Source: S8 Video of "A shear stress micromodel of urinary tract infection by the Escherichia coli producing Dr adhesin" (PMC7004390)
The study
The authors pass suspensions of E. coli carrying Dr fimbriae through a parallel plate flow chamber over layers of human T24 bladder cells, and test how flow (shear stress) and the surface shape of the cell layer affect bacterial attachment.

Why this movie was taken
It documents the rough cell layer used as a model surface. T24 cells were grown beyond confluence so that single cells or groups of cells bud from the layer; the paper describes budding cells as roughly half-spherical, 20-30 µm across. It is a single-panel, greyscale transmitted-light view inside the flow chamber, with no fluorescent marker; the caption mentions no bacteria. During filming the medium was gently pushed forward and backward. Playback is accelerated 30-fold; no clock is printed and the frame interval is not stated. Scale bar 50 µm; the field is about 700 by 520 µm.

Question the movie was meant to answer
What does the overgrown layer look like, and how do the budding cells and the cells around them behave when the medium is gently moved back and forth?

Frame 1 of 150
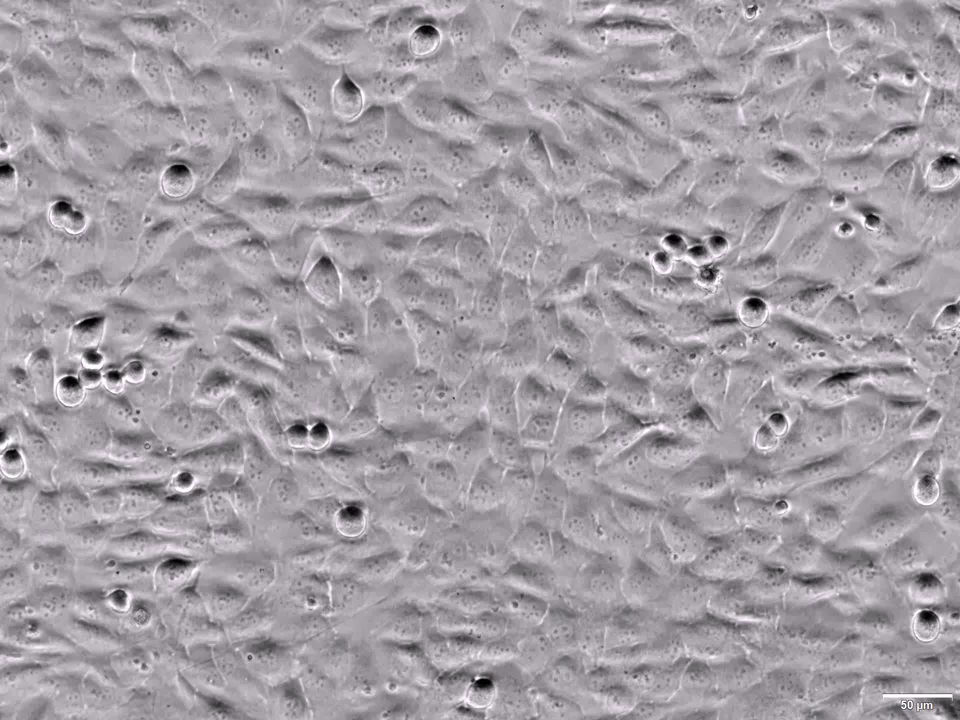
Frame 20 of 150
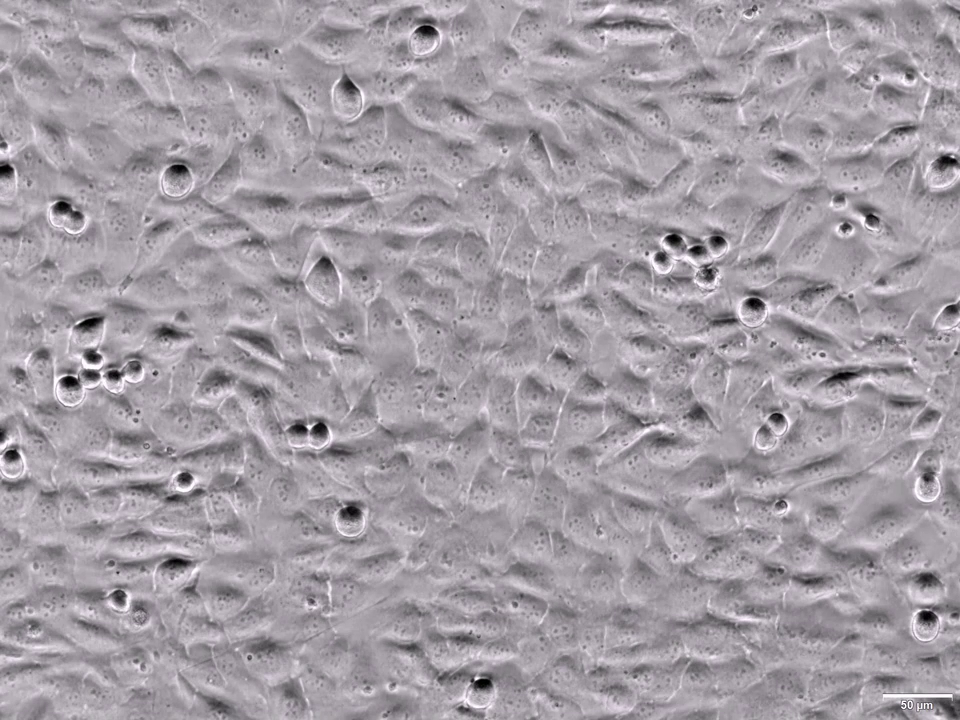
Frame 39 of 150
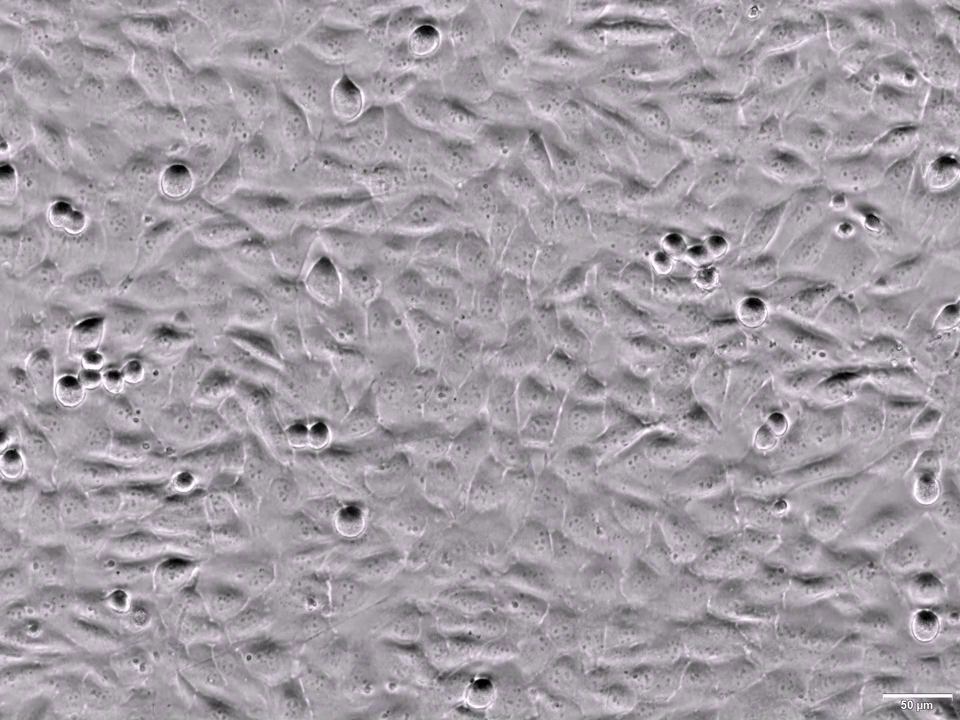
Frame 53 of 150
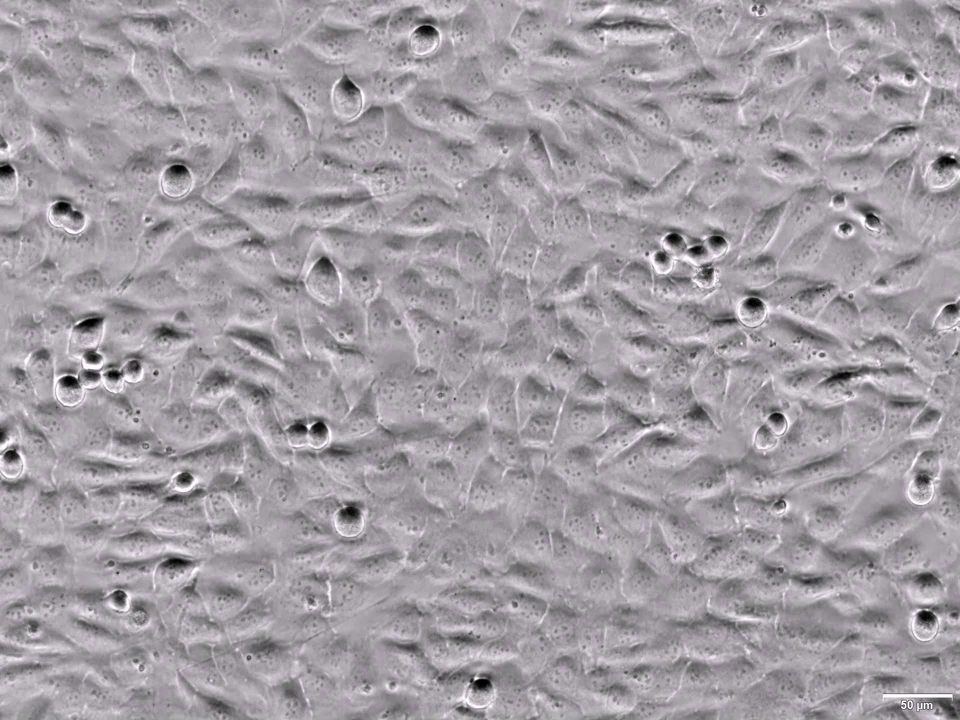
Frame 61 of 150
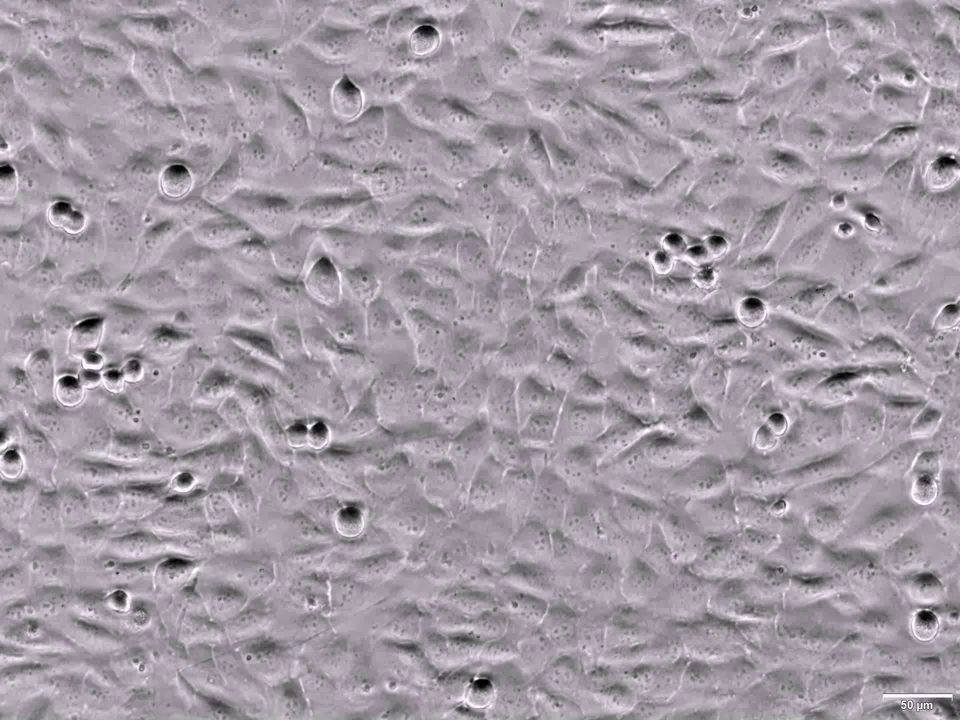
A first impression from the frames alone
The anchor appears to shift in steps during strong pushes. The cell ends roughly 10 µm farther over its neighbour than at the start. Most of this comes at the lurch of about 5 µm (93) and after the strong pushes (136-149), with almost no drift in the quiet period (69-92). Stepwise displacement under load suggests anchor slip, plastic tether elongation, or rolling followed by new adhesion. To-and-fro flow could therefore move a raised cell across the sheet without detaching it.

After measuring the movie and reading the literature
Loosely held cell jumps sideways, across the flow
One rounded bladder cell, rocked to and fro by moving fluid, changed its position in the image in three abrupt jumps, ending about 10 micrometres away across the flow rather than along it; part of this may be the cell lifting rather than travelling.

This is one cell of 18 tracked, and the movie holds no focus series, adhesion marker or still period, so the cause cannot be tested here.

The cell at the right edge is a rounded T24 cell on a flat, crescent-edged base. It does end elsewhere: its lower rim moves 14.3 px, about 10 um, and its dark cap equally overall. There are three jumps. The first, at frame 6 (1.8 um), reversed fully with a time constant of about 30 frames. The second, at 93 (4.8 um), held for 42 frames. The third, around 136-149 (about 5.5 um), is followed too briefly to call lasting. Seventeen control cells stay within 0.4 px in y, so this is not stage drift.

The first reader's reading is only partly right. Debris and the cell's swings run left-right, but the displacement runs up the image, across the flow. Hence it is not a ratchet carrying the cell downstream. Nor do jumps simply follow strong pushes: of two strong-push episodes registered by a neighbour (101 and 136-142), only the second left a shift, and that neighbour hardly moves at 93. Another neighbour and the target hint at a modest push then.

At 136-142 the cell is thrown more than 20 um aside, exposing its base, and returns; a dark extension points towards the base. The simplest account is that attachments fail in discrete events and the cell recoils or pivots towards those that remain. The tether and recoil are inferred. Several measurements do not help it. The wider swings after 93 are not clearly softening: relative to the neighbour the rise is 1.4-fold with an interval including no change, 1.7-fold only if two blurred frames are dropped, and some rise preceded 93. Regression slopes are unchanged. Rim and cap move unequally at 93.

A serious rival is optical: relief shading runs along the same axis as the jumps in 8 of 9 cells, and the cap enlarges each time, so part of the shift may be lifting.

The authors filmed this to show slight movement of budding cells, and Fig 7H draws budding, exfoliation and rolling; the passages read report no jumps. In S10, 0 of 4 budding cells shift, under steady flow only. Sequential peeling from one edge is already described, and tethered parasites return near their original position. What remains is one record of discrete, partly reversible displacement across the flow.

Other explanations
(a) Largely apparent shift from lifting under relief contrast, about 30%. For: shading runs along y, like the jumps, in 8 of 9 raised cells measured (88-128 degrees), and the cap changes with each jump. Against: fitted radius stays about 12 px, edges stay sharp, 10 um would need a large rise, and the ninth cell, K, on the same side of the field, reads 179 degrees (its patch is near the edge); the target's own axis was not measured. It may add to the best explanation. (b) Anchor slip or ratcheting along the flow, about 5%: the shift is across the flow. (c) Plastic tether elongation, about 5%: fits wide swings; against, the cell ends nearer the crescent and the first shift recovered. (d) Rolling and re-adhesion, about 8%: texture changes after 142 allow rotation; no rolling track. (e) Drift, splice or compression, <1%: 17 controls still. (f) Steady flow bias, about 1%: wrong direction; a small cross-flow component late on is not excluded, since debris also wanders in y.

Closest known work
Nearest: PMC6857480 (opened in passages), a review: cells can peel off with bonds failing sequentially from one edge, or lift off. Left as new: one time record of discrete, partly reversible jumps across the flow, with cause untested. PMC10032539 (opened in passages): T. cruzi dragged by flow, held by membrane nanotubules, return near original position when flow stops; a protozoan, moved by flow. PMC10165398 (opened in passages): partial adhesion loss triggers rounding, retraction fibres remain, adhesions slip after Accutase; enzymatic, no flow. PMC7004390 (opened in passages): same system; bacteria-mediated rolling along the flow. PMC11592243, PMC10670461, PMC2363138: search openings only, not opened.

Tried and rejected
Template matching gave reference-switch offsets and failed at 101-102 and 136-142; replaced by circle fit. Circle fits at 136, 138 and 142 sit at the search limit (x 957), so the swing is a lower bound. Regression on gauge cell I gave unchanged slopes (10.6 before 93, 11.6 after), against softening. Pendulum arc: y falls as x rises in 136-143 (slope -0.12), but the frame-102 left swing shows no matching rise. Debris as a z-parallax test: inconclusive. S10 tracking at frames 29-39 failed because of drawn circles. An earlier statement that the cell brightens with every jump is withdrawn: disc mean rises at 6 and 93 (165->173, 167->179) but falls at the end (174->163).

